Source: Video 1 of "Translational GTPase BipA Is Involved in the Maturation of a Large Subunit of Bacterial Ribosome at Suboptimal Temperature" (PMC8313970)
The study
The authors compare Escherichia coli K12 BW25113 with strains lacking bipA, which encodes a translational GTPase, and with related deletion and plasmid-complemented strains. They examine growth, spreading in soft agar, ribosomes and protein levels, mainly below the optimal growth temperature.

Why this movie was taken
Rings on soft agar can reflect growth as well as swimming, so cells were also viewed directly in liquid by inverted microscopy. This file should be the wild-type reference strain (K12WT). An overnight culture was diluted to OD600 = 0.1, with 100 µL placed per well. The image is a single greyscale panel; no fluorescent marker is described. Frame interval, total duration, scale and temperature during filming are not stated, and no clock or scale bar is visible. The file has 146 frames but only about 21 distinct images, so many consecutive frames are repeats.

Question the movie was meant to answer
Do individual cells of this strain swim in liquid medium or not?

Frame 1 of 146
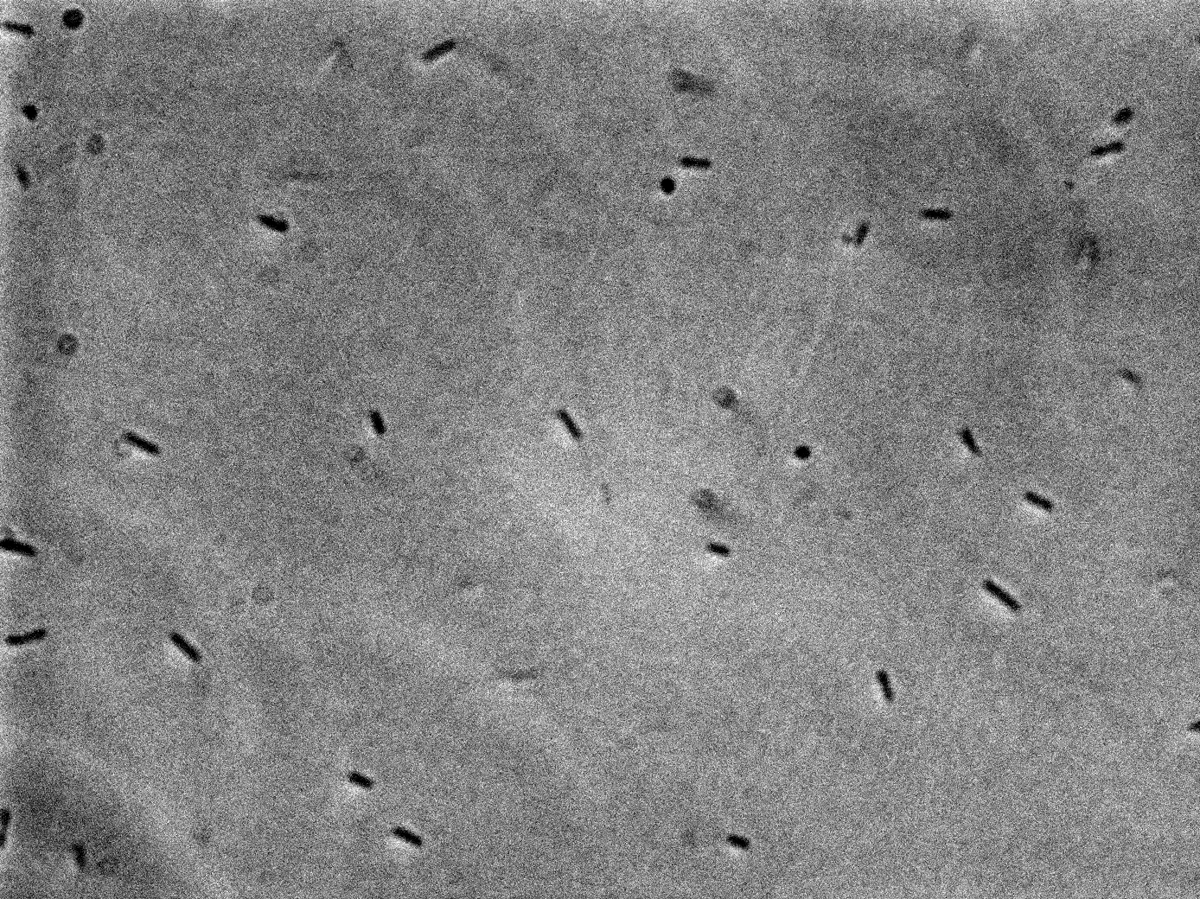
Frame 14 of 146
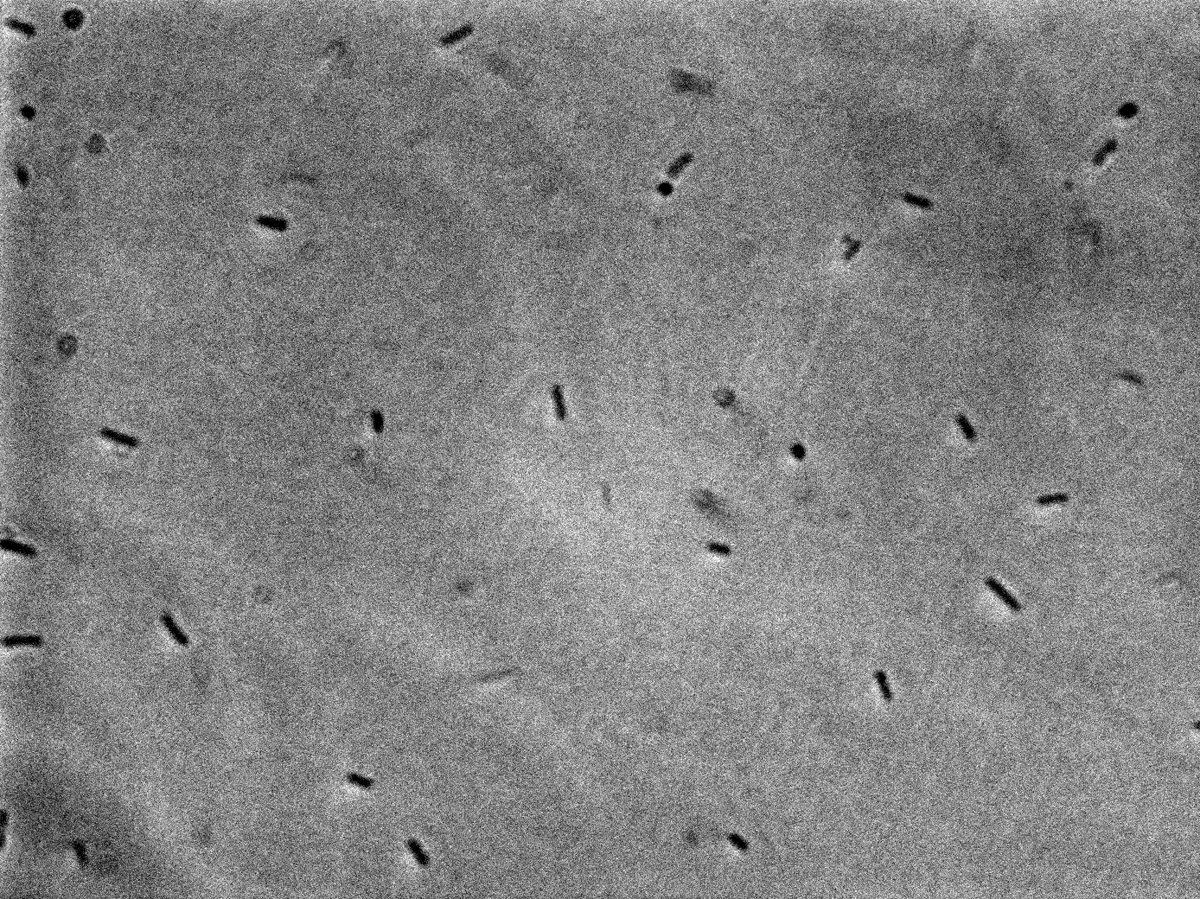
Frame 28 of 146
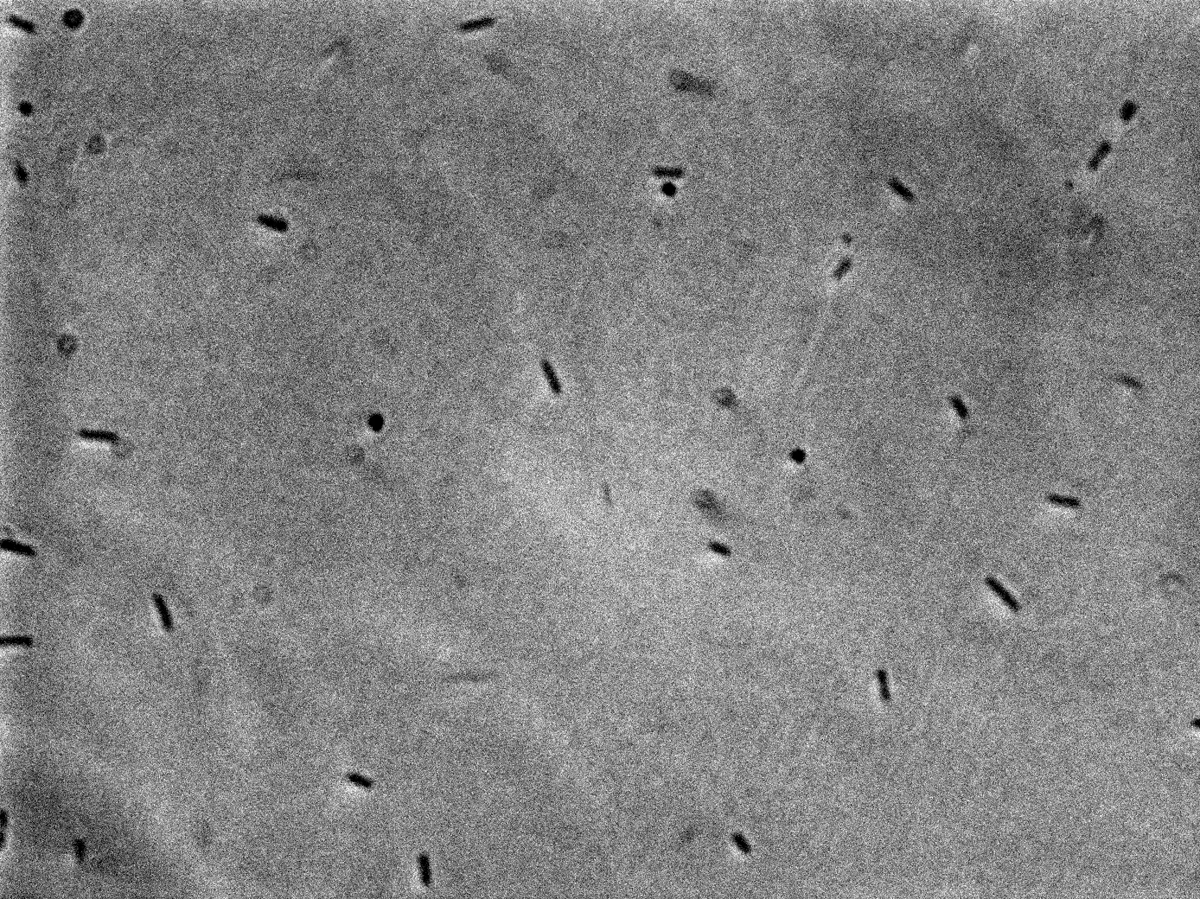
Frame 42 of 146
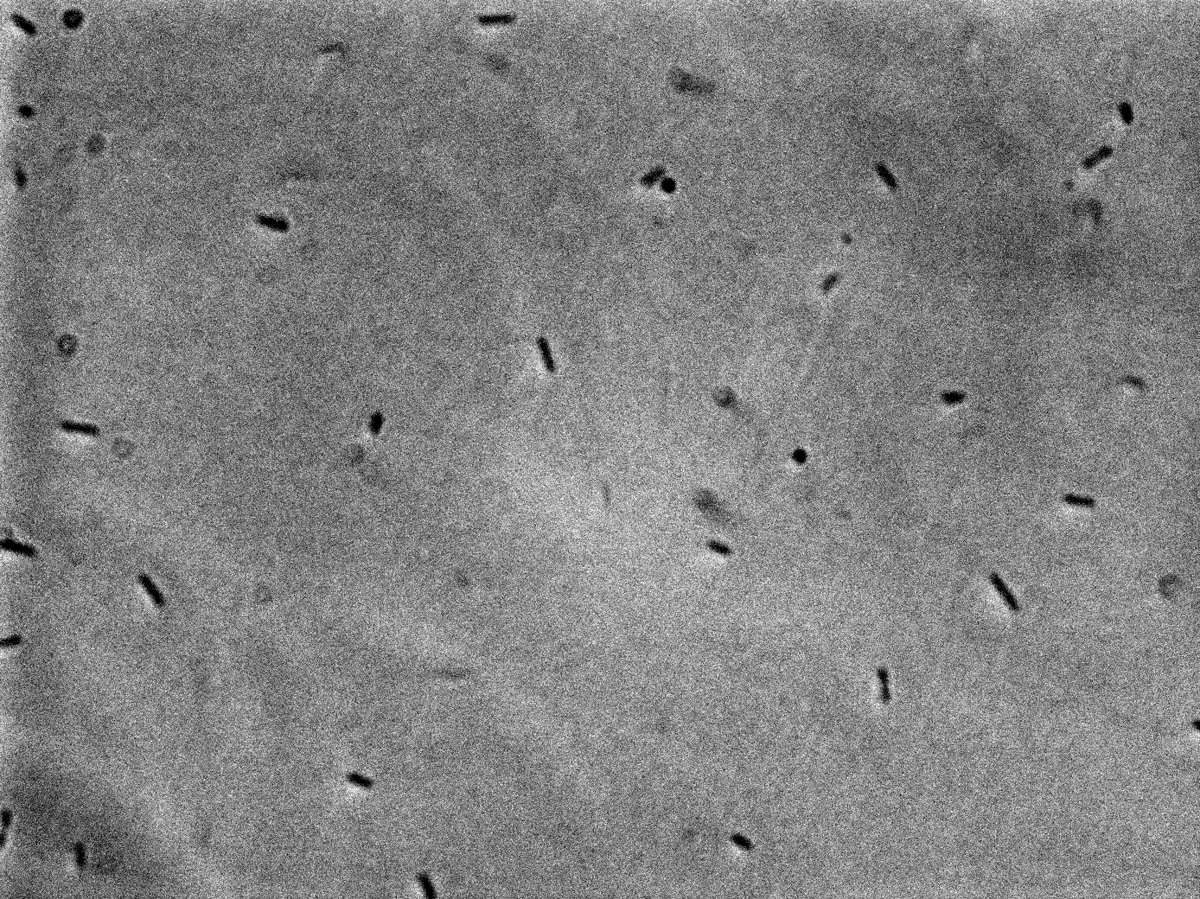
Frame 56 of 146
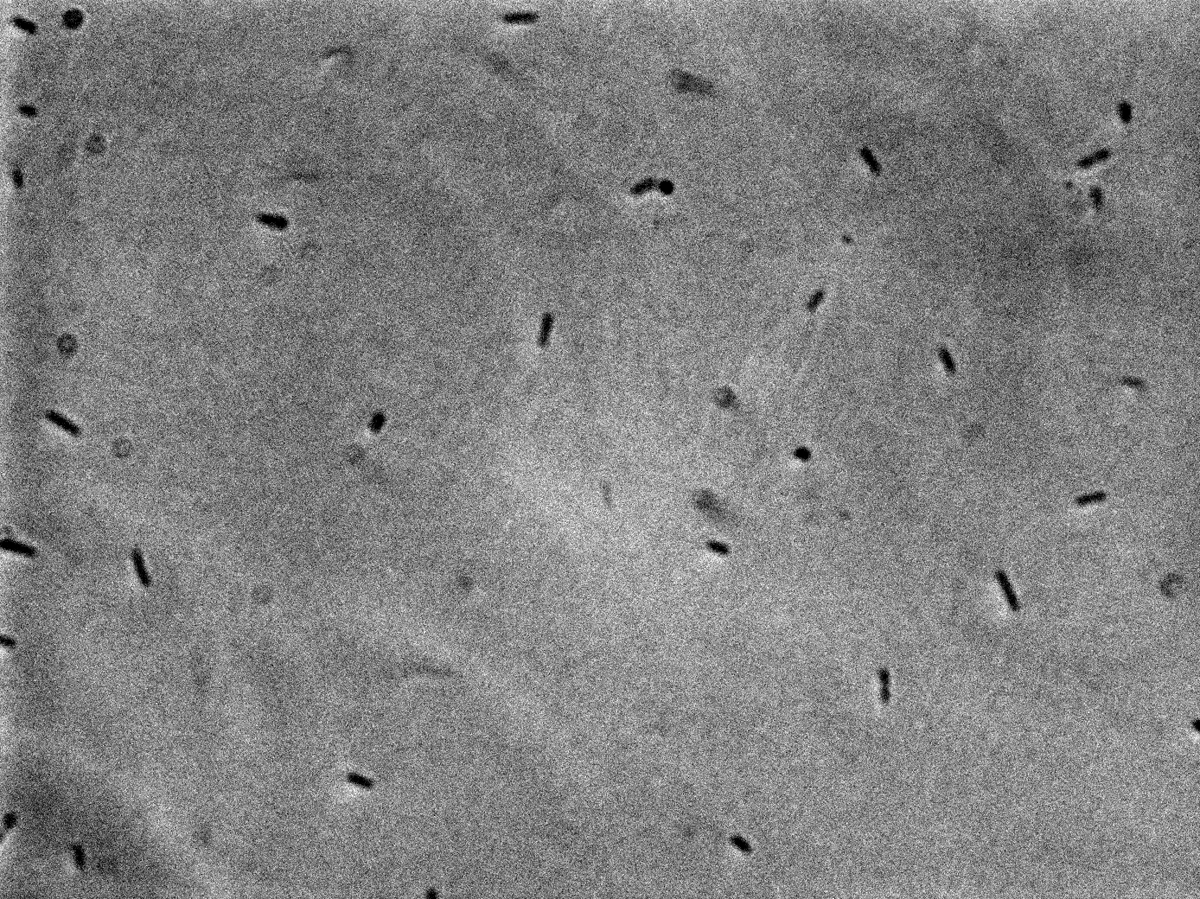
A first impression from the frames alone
Body rocking of swimmers looks quasi-periodic, with a cell-specific period of about 2.5 to 4 distinct images. The notes call the rocking 'back and forth', but in order it looks rhythmic. The rod passing the disc lies nearly horizontal at about frames 1, 28, 52, 80, 105 and 126-136, and steep and often foreshortened at about 14, 36-42, 64, 92 and 112. The far-left climber is most upright near 8, 28, 52, 70, 92-100, 120 and 140, and most tilted between those times. The left-going far-left rod flattens near 8, 28, 42, 64 and 80-84. The disc-passing rod swings to one side of horizontal only and shortens when steep, as a cone traced about the swimming direction would look in projection. Thermal rocking has no preferred period. Inference: this is body counter-rotation about an off-axis flagellar bundle, sampled about three times per turn. Aliasing means the true rate could be higher. Angles were judged by eye.

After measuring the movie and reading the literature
Some swimming bacteria rock rhythmically: ordinary body wobble
Three of eleven swimming E. coli measured in this film clearly rock from side to side with a regular beat, which is best read as the already described wobble of a cell body turned by its own spinning flagella, although the flagella themselves cannot be seen here.

A motile E. coli is driven by a bundle of flagella that seldom lines up with the rod. As the bundle turns one way the body turns the other, and its long axis sweeps around the swimming direction. From above, the rod should rock with a steady beat. The first reader thought several wild-type rods do so.

What cannot be tested comes first. Flagella are invisible, the interval between images is not given, and there is no motor-off control. Cause, rate and freedom from aliasing are therefore inferred. Two expected signs of a cone, shortening of the rod and a sideways wiggle at the same period, were sought and not found, though for small swings the shortening would be near the measuring scatter.

What is seen: the film holds 21 distinct images. Three of 11 measured swimmers have a clear beat. The rod passing the disc has a period of 3.64 images, the far-left climber 3.12 and the far-right rod 3.12, with one sinusoid explaining 89, 96 and 82% of the detrended angle. The disc rod keeps its beat without the images in which it overlaps the disc. The fourth named rod is only suggestive, and the other seven show no significant short beat.

Across four films, 9 of 28 swimmers have a short-period beat against 0 of 51 non-travelling rods. Inside the reader's own range of 2.5 to 4 images the count is 6 of 28. Among rods that swing equally widely it is 8 of 22 against 0 of 19. Against this, 8 of 51 non-travelling rods pass the same test at slow periods, so slow swings are not trusted. Video_3 gives 4 of 6, Video_4 1 of 6, Video_2 0 of 5. Added swings of 6 degrees were recovered in only about a third of rods, so small wobbles are missed.

Parts of the first reading fail. The swing is one-sided only against the picture's horizontal; about the heading it goes both ways. Length does not follow steepness. Two rods share a period, so 'cell-specific' is weak.

The source paper uses the films only to state that all strains swim; its motility figure shows agar rings, and figures 1 and 4 show growth and proteins. PMC4938119 already reports oscillating body orientation in swimming E. coli, calls it wobbling and gives about 20 degrees. PMC6126814 describes the bundle pushing the body off axis. Random-walk surrogates do not reproduce the three peaks, so known body wobble is the best account. It is real, but ordinary.

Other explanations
1. Thermal rocking (about 0.04). For: non-travelling rods jiggle too (median rms 4.7 deg), and 8 of 51 pass at slow periods. Against: random-walk surrogates matched the three clear peaks at p 0.000-0.007, and none of 4000 did so with a period under 4.2; 0 of 51 non-travelling rods have a short period. Weakness: these rods are mostly held in place, so they are not a full control for a free non-swimmer.
2. Camera, repeated-frame, drift or segmentation artefact (0.02). For: repeated frames; disc overlaps one rod. Against: one image per group used; periods differ in the same film; absent from still rods; disc rod passes without overlap images; visible by eye.
3. Repeated brief tumbles (0.03). Against: smooth paths and regular return of angle. May apply to large irregular swingers such as rod 23.
4. Flagella-driven but planar yaw near a surface instead of a cone (about 0.06; not separable here). For: near-constant length (sd 0.8 px for climber and far-right rod). Against: a small cone would look the same.
Aliasing alters the period, not the existence of a rhythm, and is untested.

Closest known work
PMC4938119 (opened) is nearest: E. coli in buffer, phase contrast at 30 frames/s; body orientation oscillates along the path, is called wobbling and read as the projection of a helical trajectory; angle about 20 deg. Same phenomenon and species, similar measure; differs in known timing, polymer comparison and strain. Left as new: only that the same rocking can be measured in these unlabelled films.
PMC6126814 (opened): Salmonella; the bundle pushes the body off axis giving wobble, and body angular velocity comes from power spectra of dark-field flicker. Same mechanism; other species and optics.
PMC1855780 (Darnton et al., On torque and tumbling in swimming E. coli): tried, not available; known here only as a reference in PMC4938119.

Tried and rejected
Capsule fitting of every rod returned nothing; image moments used instead. First disc mask failed during overlap; redone and checked without those images. Foreshortening and lateral wiggle as cone signatures: not found. Slow-period peaks (5 or more images) discarded because 8 of 51 non-travelling rods also pass; this removes one swimmer in Video_2 (period 7.7, q 0.004). Linear and quadratic trends and a swing-size-matched comparison leave the result standing. No rate in Hz: no clock or scale.

